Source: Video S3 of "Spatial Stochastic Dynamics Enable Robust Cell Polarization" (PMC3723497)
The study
The authors combine live imaging of Saccharomyces cerevisiae with deterministic and stochastic computer models. They ask how mating pheromone leads to formation of the polarisome, a protein complex at the tip of the mating projection, and how it relates to its upstream cue, active Cdc42 on the membrane.

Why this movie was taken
It is the live-cell part of the tracking experiments, for comparison with simulations. Living cells (W303 background) carry Ste20-GFP (green, a reporter of active Cdc42) and Spa2-mCherry (red, a polarisome scaffold protein); overlap looks yellow to orange. They were treated with 100 nM alpha-factor for 2 to 3 h, then imaged in uniform pheromone, with no imposed gradient. Cells were immobilised on glass with concanavalin A and imaged on a confocal microscope (60x objective). Single two-colour view; images 30 s apart; 1 s of video is stated to equal 30 s of real time. No clock or scale bar is visible in the supplied frames.

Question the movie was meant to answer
Where are the active-Cdc42 reporter and the polarisome marker on the cell over time, and how do their positions and timing relate?

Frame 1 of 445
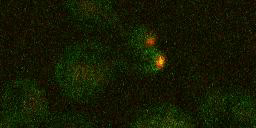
These are haploid yeast cells reading mating pheromone and deciding where to grow. Alpha-factor binds its receptor and frees Gβγ, which through the scaffold Far1 brings the exchange factor Cdc24 to the membrane to activate Cdc42. Active Cdc42 binds effectors such as the kinase Ste20, so membrane Ste20-GFP reports where it is. It also recruits and activates the formin Bni1, which works with the scaffold Spa2 in the polarisome; the actin cables nucleated there bring vesicles that build the mating projection and can carry polarity proteins back to the site. With uniform pheromone, no gradient tells the cell where the front should be, so the movie tests how closely the polarisome follows Cdc42 when position depends largely on internal feedback.

After hours of pheromone, polarity is already established here. Spa2 is concentrated in two compact patches. The brighter one caps the swollen tip of a mating projection, joined by a faint neck of diffuse Ste20 to the large round body. There it overlaps strongly with Ste20, which extends beyond it along the tip, as if the polarisome occupies only part of a wider Cdc42 domain. The other patch is mostly Spa2, with weaker Ste20, and sits on a separate lobe, most likely the tip of a neighbouring cell, so the two markers need not match in amount. The far side of the large body and the surrounding cells show only diffuse Ste20, probably cytoplasmic, though their tips may lie out of focus or out of view.

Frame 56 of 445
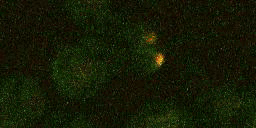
The polarity sites persist rather than relocate over these five and a half minutes: the tip of the large cell's projection keeps its close overlap of Ste20 and Spa2, with dimmer Ste20 still flanking it along the cell edge. Both markers there lose only about a tenth of their strength. Neither protein needs to be static for that. Cdc42 feedback and actin-based delivery probably keep replacing molecules as they detach or are internalised, so the site outlasts its components. The balance of markers within the patch fluctuates, with no consistent sign of one leading the other.

The second site, on the neighbouring lobe, loses about a third of its Spa2 within the first two minutes and then fluctuates without a further steady fall, while its weaker Ste20 hardly changes. Because this is probably another cell, it is not competing with the bright tip for the same proteins; partial loss of its own polarisome or a small change of focus is likelier. Diffuse Ste20 in surrounding cells shows no clear decline, so bleaching of that marker is slight so far. The site's slight displacement is too close to overall drift to call wandering.

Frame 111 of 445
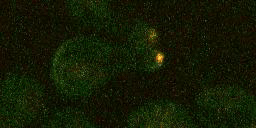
The large cell starts a faint second polarity zone while its first front stays strong. Its projection tip holds a compact, closely overlapping patch of Ste20 and Spa2, with weaker Ste20 on the adjoining edge, so the polarisome still sits within a broader Cdc42 domain. On the opposite side of the round body, Ste20 gathers into a broad, thin rim that reaches about twice the level of the cell edge beside it by eleven minutes. A trace of Spa2 appears along the same arc, but no patch. The same focal plane still shows the other edges of the cell without such enrichment, so this is probably local Cdc42 activity rather than membrane simply coming into focus, although focus may help reveal it.

The neck joining body to tip is now clearer, and a dark gap separates it from the lobe that carries the second site. The bright tip and the rim therefore appear to be two ends of one cell, and the second site to belong to a neighbour. That neighbour's Spa2 tightens and spreads, stays visible, then looks more mixed as its Ste20 rises slightly, changes close to the noise. Neither marker clearly leads there or at the bright tip.

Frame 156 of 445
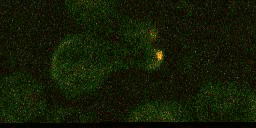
The large cell keeps its dominant front while the polarity zone at its opposite end strengthens. Ste20 and Spa2 stay tightly overlapped at the strong tip, and dimmer Ste20 stands out as a short arc along one flank, with the polarisome at the arc's end nearer the neighbouring lobe. Spa2 thus still covers only part of the Cdc42 domain, and off-centre. Polarisome assembly probably needs more than Cdc42 activity above background, for example local actin delivery that reinforces the densest spot. The patch does not move beyond the general drift of the field.

On the far rim of the round body, Ste20 holds at more than twice the level of the flanking edge, and Spa2 along the same broad arc roughly doubles from its trace level, though still without a patch. A low-level polarisome zone is therefore developing together with the Ste20 domain rather than long after it. The outline tapers continuously from this rim to the strong tip, as expected for one cell with one projection.

The second site, on the neighbouring lobe, loses Spa2 in steps and some Ste20, ending as a faint, loose cluster. Loss within that cell, focus or mCherry bleaching could each explain it.

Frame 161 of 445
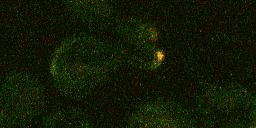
The dominant front holds its polarity through a single 30 s acquisition step. Spa2 and Ste20 still overlap in one compact patch at the strong tip, and Ste20 continues as a thin arc along the same flank. The arc looks crisper, with a little mixed signal where it meets the patch; this may be a small spread of polarisome proteins along the Cdc42 domain, but the change is near the noise.

The neighbouring cell's site has not dissolved: Spa2 and Ste20 again form a short band along a curved, tip-like edge. Its strength is little changed from the previous image, so the altered shape may be no more than focus or short-lived fluctuation.

The far rim of the large body keeps its broad Ste20 arc, with faint Spa2 along it but no compact polarisome. Its total signal hardly changes in this step. Interior signal dips slightly in several cells, so the rim's sharper look is more likely focus or noise than Ste20 moving from cytoplasm to membrane.

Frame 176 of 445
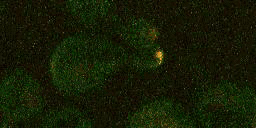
The dominant front keeps its place over three acquisition steps. Ste20 and Spa2 tighten into one compact spot, then the overlapping signal lengthens along the tip toward the flank that carried the Ste20 arc, ending as a bright patch with a short tail. Polarisome proteins may be spreading locally along the Cdc42 domain, perhaps as actin-delivered membrane shifts it, but this is a fluctuation in shape rather than directed wandering. Neither marker visibly leads.

The second site persists as a weak, diffuse Spa2 patch with less Ste20 mixed in. It lies at the edge of a rounded lobe, and a dark gap separates that lobe from the large body and its neck, which supports a neighbouring cell and argues against competition within one cytoplasm.

The large body's far rim stays polarised but dims a little in both Ste20 and Spa2. With interior signal up slightly at the same time, focus or exposure could account for this as easily as a brief loss of Cdc42 activity.

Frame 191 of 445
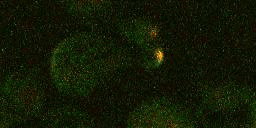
The polarisome pulls back into one compact spot while the wider Cdc42 domain stays, restoring the nested arrangement seen earlier. The tail of mixed Spa2 and Ste20 along the flank of the strong tip first shrinks to a small bright cluster, then disappears, leaving a dim fringe of mostly Ste20 beside an elongated, overlapping patch. The polarisome therefore did not take over that flank. Probably the outlying Spa2 detached, or was not replenished, where Cdc42 activity and actin delivery are weaker, while feedback held the core. The core itself stays put, so this is remodelling at the patch's edge, not wandering.

The neighbouring cell's site remains rich in Spa2 with less Ste20, neither growing nor collapsing as the strong patch changes shape, as expected if the two lie in separate cells.

The far rim of the large body holds its broad Ste20 arc, with a faint, fluctuating Spa2 signal along it but no compact patch. Both markers stay close to their previous levels, so this zone waits at low strength while the strong tip dominates.

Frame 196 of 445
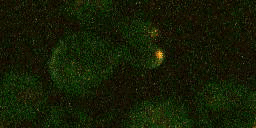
The dominant front keeps its core while the polarisome contracts a little further within one acquisition step. The elongated patch of overlapping Spa2 and Ste20 becomes a rounder spot at nearly the same place on the strong tip, with the amounts of both markers almost unchanged. Ste20 still curves away along one flank with little Spa2, so the polarisome again sits at one end of a wider Cdc42 domain. Probably feedback and actin delivery favour the core over the flank, but this shape change is within the fluctuations already seen, and neither marker leads.

The neighbouring cell's site stays small and weak, with Spa2 and Ste20 more evenly mixed. Diffuse Ste20 rises slightly in several cells, lowering contrast at the far rim of the large body, so focus or exposure explains that better than lost Cdc42 activity.

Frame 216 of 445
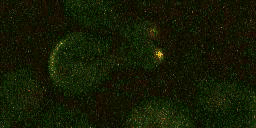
The large cell is strengthening the polarity zone opposite its projection just as the projection tip begins to weaken. The far rim's Ste20 brightens unevenly, becoming a sharp, beaded arc at the end, and the Spa2 along it rises to about twice its previous level, although there is still no compact polarisome. Interiors of this cell and its neighbours do not brighten, so exposure explains this poorly, though sharper focus could contribute. This looks like an early second front.

The dominant front stays in place as a compact patch. After holding steady for two steps, it loses roughly a tenth of its Ste20 and a fifth of its Spa2, the extra Spa2 loss perhaps including mCherry bleaching. Its flank arc sharpens briefly, then shortens and nearly vanishes, so the Cdc42 domain now barely exceeds the polarisome. Loss at one end of the cell while the other gains fits competition for a shared pool through the connecting neck, but focal tilt could do the same. The neighbouring cell's site remains weak and fluctuating.

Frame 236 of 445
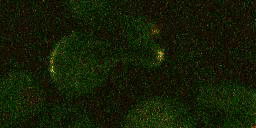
The far rim of the large body now looks more like a genuine polarity zone, with Spa2 joining Ste20 in visible clusters, although no settled polarisome has formed. The long beaded arc gathers into a short mixed cluster partway along the rim, fades to a faint band, then returns as an arc brightest at the end away from its earlier peak. Active Cdc42 has probably not condensed into one self-reinforcing spot, so Spa2 may bind briefly wherever Cdc42 and actin are locally densest. The peak shifts in bursts rather than sliding steadily, and the signal is weak enough for noise to shape it, so directed wandering is not shown.

The original tip keeps its position but goes on weakening. Its patch compacts, looks briefly stronger, then lengthens a little along the flank, ending with about a fifth less Ste20 and a third less Spa2 than at the start of this interval. The flank's brief recovery is therefore not a recovery of the tip. With the rim holding or gaining while neighbouring cells' diffuse Ste20 does not fall, competition between the two ends is plausible, though not proved. The neighbour's site persists as a small, mixed patch.

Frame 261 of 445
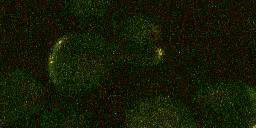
The far rim of the large body is behaving as an unsettled polarity zone, with Spa2 now in several foci inside a broader band of Ste20. Mixed signal first condenses into a short cluster partway along the rim, then extends toward the side nearer the lobe. The newer stretch holds while the original cluster dims, and the zone ends as two separated spots joined by fainter Ste20, which also continues beyond the lower one. Active Cdc42 probably feeds back locally at several places, with actin delivery briefly favouring one or another, so polarisome foci form without one winning. Because the original position recovers, this looks more like spreading and splitting than one patch travelling, although single foci are near the noise.

The rim's total Spa2 and Ste20 both rise while the original tip keeps shrinking. That tip still has a compact, overlapping patch, but with most of its flank Ste20 gone it holds little more than half the Ste20 and less than half the Spa2 it began the movie with. Diffuse Ste20 in neighbouring cells has not fallen to match, so bleaching of that marker does not explain the loss. The neighbour's site fades to a faint haze, which could be polarisome loss, focus or bleaching. Neither marker clearly leads.

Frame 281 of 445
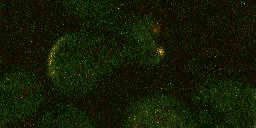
The far rim of the large body comes close to settling on one polarisome, then breaks it up again. The Spa2 focus nearer the lobe is lost first, while the one partway along the rim strengthens into a compact mixed cluster with Ste20 tapering away on both sides. That is the nested arrangement of the strong tip, but it does not last: the cluster gives way to separate foci on either side of its position, and the zone ends as a beaded band with a faint spot farther from the lobe. Probably Cdc42 feedback and actin delivery can briefly favour one spot, but not hold it, perhaps because new membrane dilutes it. The Ste20 band outlasts each Spa2 arrangement, so the polarisome reshuffles within a more persistent Cdc42 domain.

The strong tip keeps its compact overlapping patch. The second site regains a loose, Spa2-rich cluster with little Ste20, so its earlier fading was reversible and bleaching alone cannot explain it.

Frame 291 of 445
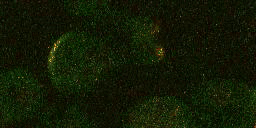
The far rim of the large body gathers its polarisome toward the side nearer the lobe, probably within only a couple of acquisition steps. The faint Spa2 spot farther from the lobe goes first, leaving a stretch of Ste20 with little Spa2. The mixed band then extends the other way and ends with its strongest foci there, while its middle stays weakly occupied. Spa2 thus shifts its weight within a Cdc42 domain that reaches beyond it on both sides. Probably local feedback and actin delivery reinforce one end while unsupported Spa2 detaches at the other. The rim gains contrast as interiors dim in all cells, so focus or exposure may sharpen it, but that would not easily explain the one-sided redistribution. It could be the start of wandering, though this region has regained and lost foci before.

The strong tip briefly lengthens along its flank with Ste20, then shrinks back to a compact patch at the same place. The second site fades to a faint, more mixed cluster, again within its usual fluctuation.

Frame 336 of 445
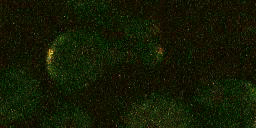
The far rim of the large body is consolidating its scattered polarisome into one strong patch, the clearest sign so far that a second front is forming. Spa2 and Ste20 first spread back along the band, away from the lobe, then weight shifts briefly toward the lobe again. One focus partway along the rim finally brightens and thickens, while Spa2 drains from the lobe side and leaves fainter Ste20 flanking the patch. The lobe-ward shift I suggested might begin wandering did not continue. The rim's total Ste20 and Spa2 change little during this step, so the cell seems to gather material already there into one place. Probably Cdc42 feedback and actin delivery have pushed one spot ahead of its neighbours inside a broader Cdc42 domain, though an earlier cluster here dispersed.

The original tip fluctuates and continues its long decline, ending clearly weaker than the rim patch. Both ends belong to one cell, so competition for limited polarity proteins is a plausible cause; bleaching would not brighten the rim patch, but focal tilt might contribute. The neighbour's site is only a faint, Spa2-rich haze.

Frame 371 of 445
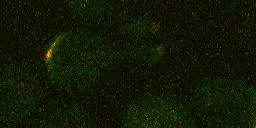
The far rim of the large body now holds a single dominant polarisome, making a genuine second front much more likely. A weaker Spa2 cluster on the side away from the lobe is lost early. The main focus then tightens and stays bright at nearly the same place, unlike the earlier clusters that dispersed. Probably Cdc42 feedback and actin delivery have passed the point where one spot sustains itself.

The Ste20 peak narrows along with the Spa2 peak, so Cdc42 activity itself seems to be focusing under the polarisome, consistent with actin delivery feeding back on it. Weaker Ste20 remains as a lopsided arc, longer toward the lobe and fading on the other side, with Spa2 in faint patches along it. Spa2 had occupied that stretch before the focus won, so this gives no evidence about which marker leads. The rim looks slightly angular at the patch, perhaps early outgrowth.

The original tip keeps a small patch, then ends very faint. This fits competition within one cell, but interiors dim too, so bleaching or focus may contribute. The second site remains a haze.

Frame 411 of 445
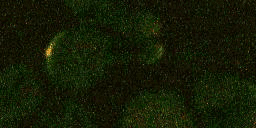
The second front on the large body's far rim now sustains itself. Its polarisome stays at nearly the same place and recovers after breaking briefly into dim specks, whereas earlier clusters there dispersed. Spa2 is soon lost from the lobe-side arc and draws back into a compact core overlapping Ste20, so the spread along that arc was not the start of relocation. Ste20 flanks the core on both sides by the end, restoring a polarisome nested within a wider Cdc42 domain. Probably local feedback and actin delivery rebuild the core faster than molecules leave it. No clear outgrowth is visible yet.

The original tip has not been extinguished. After its minimum, Ste20 and Spa2 return there together in bursts; a small mixed patch then gives way, in the last step, to a curved band weighted toward Ste20. The neighbouring cell's site brightens abruptly in the same image as that patch, and the rim core rises too, so a change of focus probably explains much of the return. What it does show is that Cdc42 activity persists at the old tip at low level beside a strong second front. It is weak evidence against competition, because the tip remains far below its earlier strength.

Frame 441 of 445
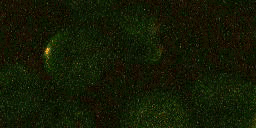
The original tip briefly rebuilds a small polarisome while the second front is strong, then fades again. Its curved Ste20 band gains Spa2 over about a minute and condenses into a small overlapping patch, with total Ste20 hardly changed; the neighbouring cell's site does not brighten with it, so this part is not simply focus. The patch then weakens in both markers, leaving a faint Ste20 curve with only a trace of Spa2. This fits persistent Cdc42 activity that can gather a polarisome but cannot sustain it. It does not show Ste20 leading, since a mixed patch was present there shortly before this interval and both markers fall together at the end.

The far-rim front keeps its overlapping core in place throughout. The two ends of this cell can therefore be occupied at once, but very unequally, which is compatible with slow competition though not with an instant winner-take-all switch. Ste20 continues toward the lobe with little Spa2; at the end a thin mixed tail appears on the opposite side, probably edge remodelling rather than relocation. No outgrowth is clear. The second site fades to a trace, and general dimming leaves its loss uncertain.

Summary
In uniform pheromone, receptor signalling activates Cdc42 without saying where the front should be, so internal feedback largely chooses the site. Active Cdc42 recruits Ste20 and, through Bni1, supports the Spa2-containing polarisome; actin delivery probably reinforces it. The image changes every five frames, so at the stated 30 s spacing ten frames are one minute and the movie lasts about 44 minutes.

One cell switches its main front to its opposite end. It begins as a round body with a neck and a projection whose tip carries a compact Spa2 and Ste20 patch, usually with Ste20 along one flank. That tip stays strong to about frame 206, then weakens: by 261 it has a little over half its first Ste20 and less than half its Spa2, and by 371 only a trace. Meanwhile the far rim gains Ste20 and a trace of Spa2 by about 61–111, strengthens from 206, carries shifting Spa2 foci (226–321) and gathers them into one patch that persists from about 336. The old tip returned weakly around 406–421, partly through focus. The front was re-established at the other end rather than sliding there. No outgrowth was clear at the new site. The second, Spa2-rich site most likely belongs to a neighbouring cell and fades slowly.

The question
The movie answers position well. Both markers concentrate at the same cell-edge sites. During the search phase the polarisome is the narrower: between 251 and 316 Spa2 spans about 55–60° of the rim and Ste20 about 75–90°. Once one focus wins, both peaks narrow to about 20–30°, with weaker Ste20 still flanking.

Timing is less clear. On the far rim both signals become detectable within the same few minutes, rise nearly in parallel, and fluctuate together with no lag at 30 s resolution; at the old tip they decline together. So no delay of Spa2 arrival behind Ste20 is measured. What comes late is consolidation: about 22 minutes separate a clear Ste20 rim (111) from a lasting compact polarisome (336). In the paper's simulation (Video S4) the Cdc42 cue jumps to the opposite side at once, and Spa2 follows within several minutes while the old patch lingers. The living cell instead keeps Ste20 at both ends for much of the switch.

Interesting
1. *A second front opposite the first.* The old tip weakens as the rim strengthens, while neighbouring cells' diffuse Ste20 holds until about 330, so bleaching of Ste20 does not explain it. Competition for a shared pool is likely but focal tilt remains possible. Multiple projections in prolonged alpha-factor form sequentially [PMC2735001]. Z-stacks with a membrane marker would exclude tilt, and optogenetic Cdc42 activation at one end would test competition.

2. *Several Spa2 foci precede one.* A search phase seems to end once feedback sustains one spot (226–336), resembling the indecisive period before commitment in mating cells [PMC9027094]. I am confident in the sequence, less in individual foci. Faster 3D imaging, with Bni1 loss or low-dose latrunculin, would test whether actin is needed to consolidate them.

3. *Ste20 is broader than Spa2, then focuses with it.* A threshold, or dependence on actin delivery, could restrict the polarisome, and the polarisome could in turn focus Cdc42. But Ste20 also binds Gβ [PMC3718343], so it may not report Cdc42 alone. A CRIB-only Cdc42 reporter and a Gβ marker, repeated with fluorophores swapped, would separate these.

